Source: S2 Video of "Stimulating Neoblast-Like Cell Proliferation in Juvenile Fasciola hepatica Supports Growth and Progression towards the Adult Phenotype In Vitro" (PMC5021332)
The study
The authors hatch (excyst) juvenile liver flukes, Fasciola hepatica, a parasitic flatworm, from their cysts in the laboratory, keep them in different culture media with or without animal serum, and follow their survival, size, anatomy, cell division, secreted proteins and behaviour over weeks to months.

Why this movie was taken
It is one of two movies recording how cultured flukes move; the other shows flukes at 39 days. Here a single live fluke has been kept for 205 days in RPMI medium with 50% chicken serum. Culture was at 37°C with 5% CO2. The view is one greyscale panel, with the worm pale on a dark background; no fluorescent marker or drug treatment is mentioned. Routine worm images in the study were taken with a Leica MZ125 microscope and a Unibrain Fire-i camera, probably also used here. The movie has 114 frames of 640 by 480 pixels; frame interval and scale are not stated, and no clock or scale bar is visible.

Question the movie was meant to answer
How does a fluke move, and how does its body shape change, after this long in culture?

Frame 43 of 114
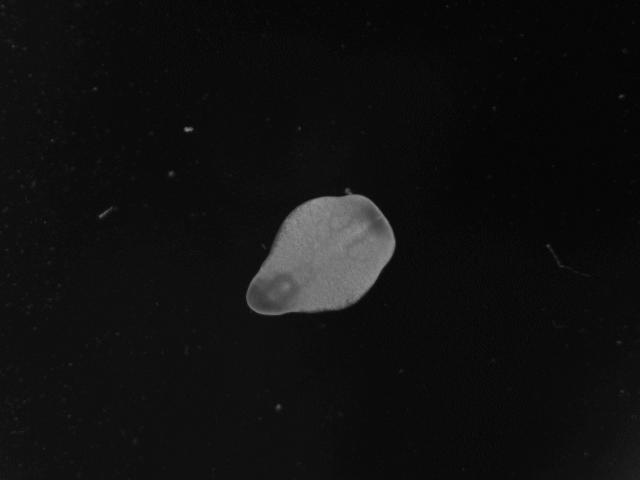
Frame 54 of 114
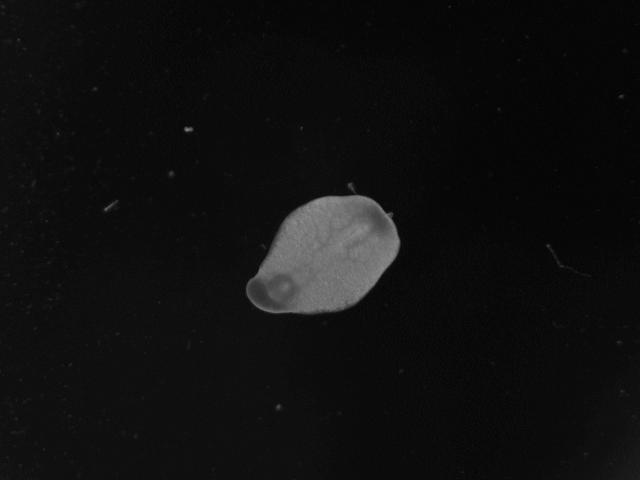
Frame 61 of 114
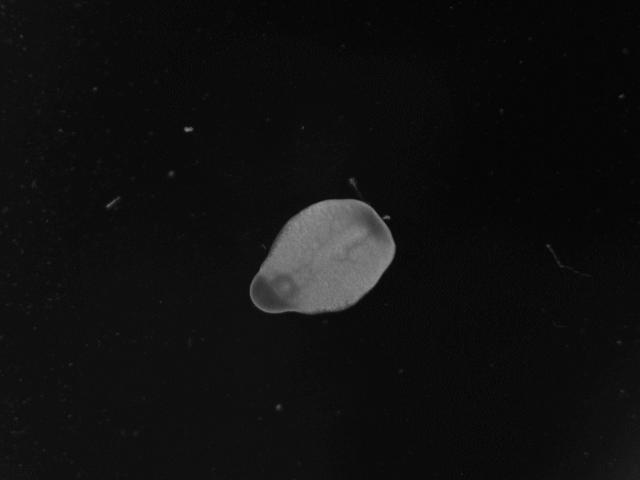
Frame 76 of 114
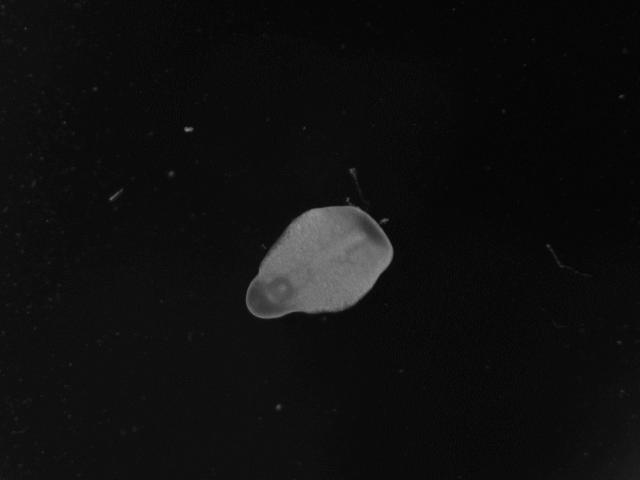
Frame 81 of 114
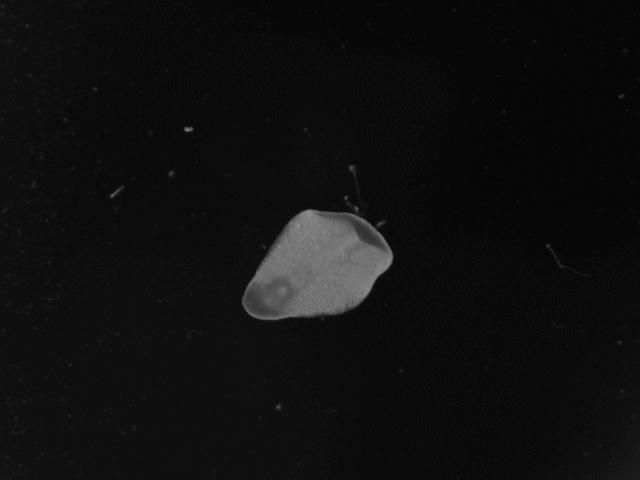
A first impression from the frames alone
A beaded thread seems to be paid out from the worm's rear, not simply uncovered or stretched. Seen: the first speck leaves the margin near frame 42 and its thread grows to roughly a third of body length. It lengthens while the margin retreats (to about 84) and also while the margin pushes back out (about 96-107), so uncovering alone cannot explain it. From about 78 the beads move outward at nearly the tip's pace and keep roughly the same spacing from it. That suggests a string translating and being fed from the body end, not one elastic thread stretching. Established: flukes continually shed and replace their surface coat and release secretions and vesicles. Inference: the string may be shed surface coat, mucus or aggregated secretion drawn out by a slow current. Debris lying on the body and unspooling is still the simplest rival, since the first speck was visible over the body from the start.

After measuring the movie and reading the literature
Beaded thread is probably drifting debris
A beaded thread that seems to be paid out from the rear of a cultured liver fluke moves with the slow current in the dish rather than with the worm, and one similar strand in the paper's other movie starts clear of any worm and drifts onto one, so loose debris partly caught on the animal is the likeliest reading.

What cannot be tested comes first: nothing in this movie identifies the strand's material, its depth, or whether its inner end is attached to the worm. One strand on one worm is all there is.

The thread is real. A speck clears the fluke's margin at frames 41-42, two beads follow at about 73 and 77, and the visible thread grows from about 37 to 59 pixels. The first reader was right that margin movement does not explain it, since the tip moves outward whether the rear pulls in or pushes out. The claim of a fixed bead spacing is only roughly right: spacing grows 16-19%, and a kink near the inner end lags behind.

The medium itself is moving. It is full of faint particles drifting in a slow, turning current. Once the speck is outside the body, its velocity is closer to the nearby particles' drift than to the worm's rear or centroid in 9 of 9 time windows, with correlations of 0.98 and 0.80 against the drift and -0.04 and 0.50 against the rear. A distant loose rod follows the same course, and a speck stuck to the dish does not move.

Two results cut the other way. Before exit the drift fits best in only 2 of 4 windows; in frames 9-26 the speck moves as the worm does. And in 9 of 13 windows the strand is faster than every tracked nearby particle. A faster layer of medium could explain that, but it was not measured. A third speck at the margin also moves with the body, so I infer that the inner part is caught there.

The paper's other movie has one similar strand. Its inner end begins 27.7 pixels from the nearest worm, closes to 8.5 by frame 32, and it moves at close to the particles' pace. By frame 80 it appears to trail from that worm's rear. So the appearance can arise without anything being paid out, although this does not prove how the first strand began.

The paper does not mention strands in the passages found or the figures opened. The nearest opened study shows fluke surface coat released in culture by electron microscopy (PMC12418278), so the material could once have come from a worm. I put drifting, partly caught debris at about 75% and a worm-held secretion drawn out by the current at about 15%. Nothing new about fluke biology is established. Filming washed worms in clean, serum-free medium would separate the two.

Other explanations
(a) Worm-made secretion, mucus or shed surface coat held at the rear and drawn out by the current: about 15%. For: the speck moves like the body in 2 of 4 windows before exit; the inner end lags; the third speck follows the margin; flukes do release coat in vitro (PMC12418278). Against: no point of exit seen; pieces cross the margin at three places; the S1 strand is free at first. Current-following after exit does not separate this from debris, since both would be dragged.
(b) Debris that rested on the body and was then lifted off: about 5% as distinct from the best explanation. For: frames 9-26. Against: in frames 18-22 the edge of the dark rear zone sweeps past the speck, though that edge could be internal.
(c) Active extrusion from an opening: about 3%. For: strand faster than nearby particles in 9 of 13 windows. Against: speed and direction change with the current.
(d) Pure uncovering by the margin, or uniform stretch of one thread: about 2% together. The tip moves about 46 px from frame 43 to 112, and visible length grows more than bead spacing.
(e) Stage drift or repeated frames: excluded by the static speck and non-zero frame differences throughout.

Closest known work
Nearest: PMC12418278 (passages opened): F. hepatica juveniles and older flukes release glycocalyx and microvesicles in vitro, more with immune serum, and surface complexes slough away. Same: fluke surface material released in serum-containing medium. Differs: SEM/TEM of fixed worms with infection or immune sera; no live strand.
PMC5021332 (source, passages opened): same movie, strand unmentioned.
PMC4730779 (passages opened): motility scored from 30 s videos; passages returned mention no strand.
PMC9143473, PMC7846515: seen in search lists only, not opened.
Left as new: nothing biological is established; only that a drifting strand in these movies can look like one being paid out. Five searches found no paper on drawn threads from flukes.

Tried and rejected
Claim that the speck drifted freely from frame 1: dropped after the per-window test gave 2 of 4. Particle flow that might include strand pieces: repeated with the strand excluded; only 2 of 99 tracks were lost and the result held; the S1 flow was also redone without the strand region. Seeing beads over the pale body by high-pass filtering: only the first speck could be followed, to about frame 33. S1 patch tracking fails once that patch reaches the worm (after about frame 72), so later velocities are not used. The first ridge trace jumped to a bead and was redone. Whether the S1 strand passes above or below the worm could not be decided. The first drift test on the faint filament and on the rod failed through noise and thresholding; the bright static speck and a second rod track were used.

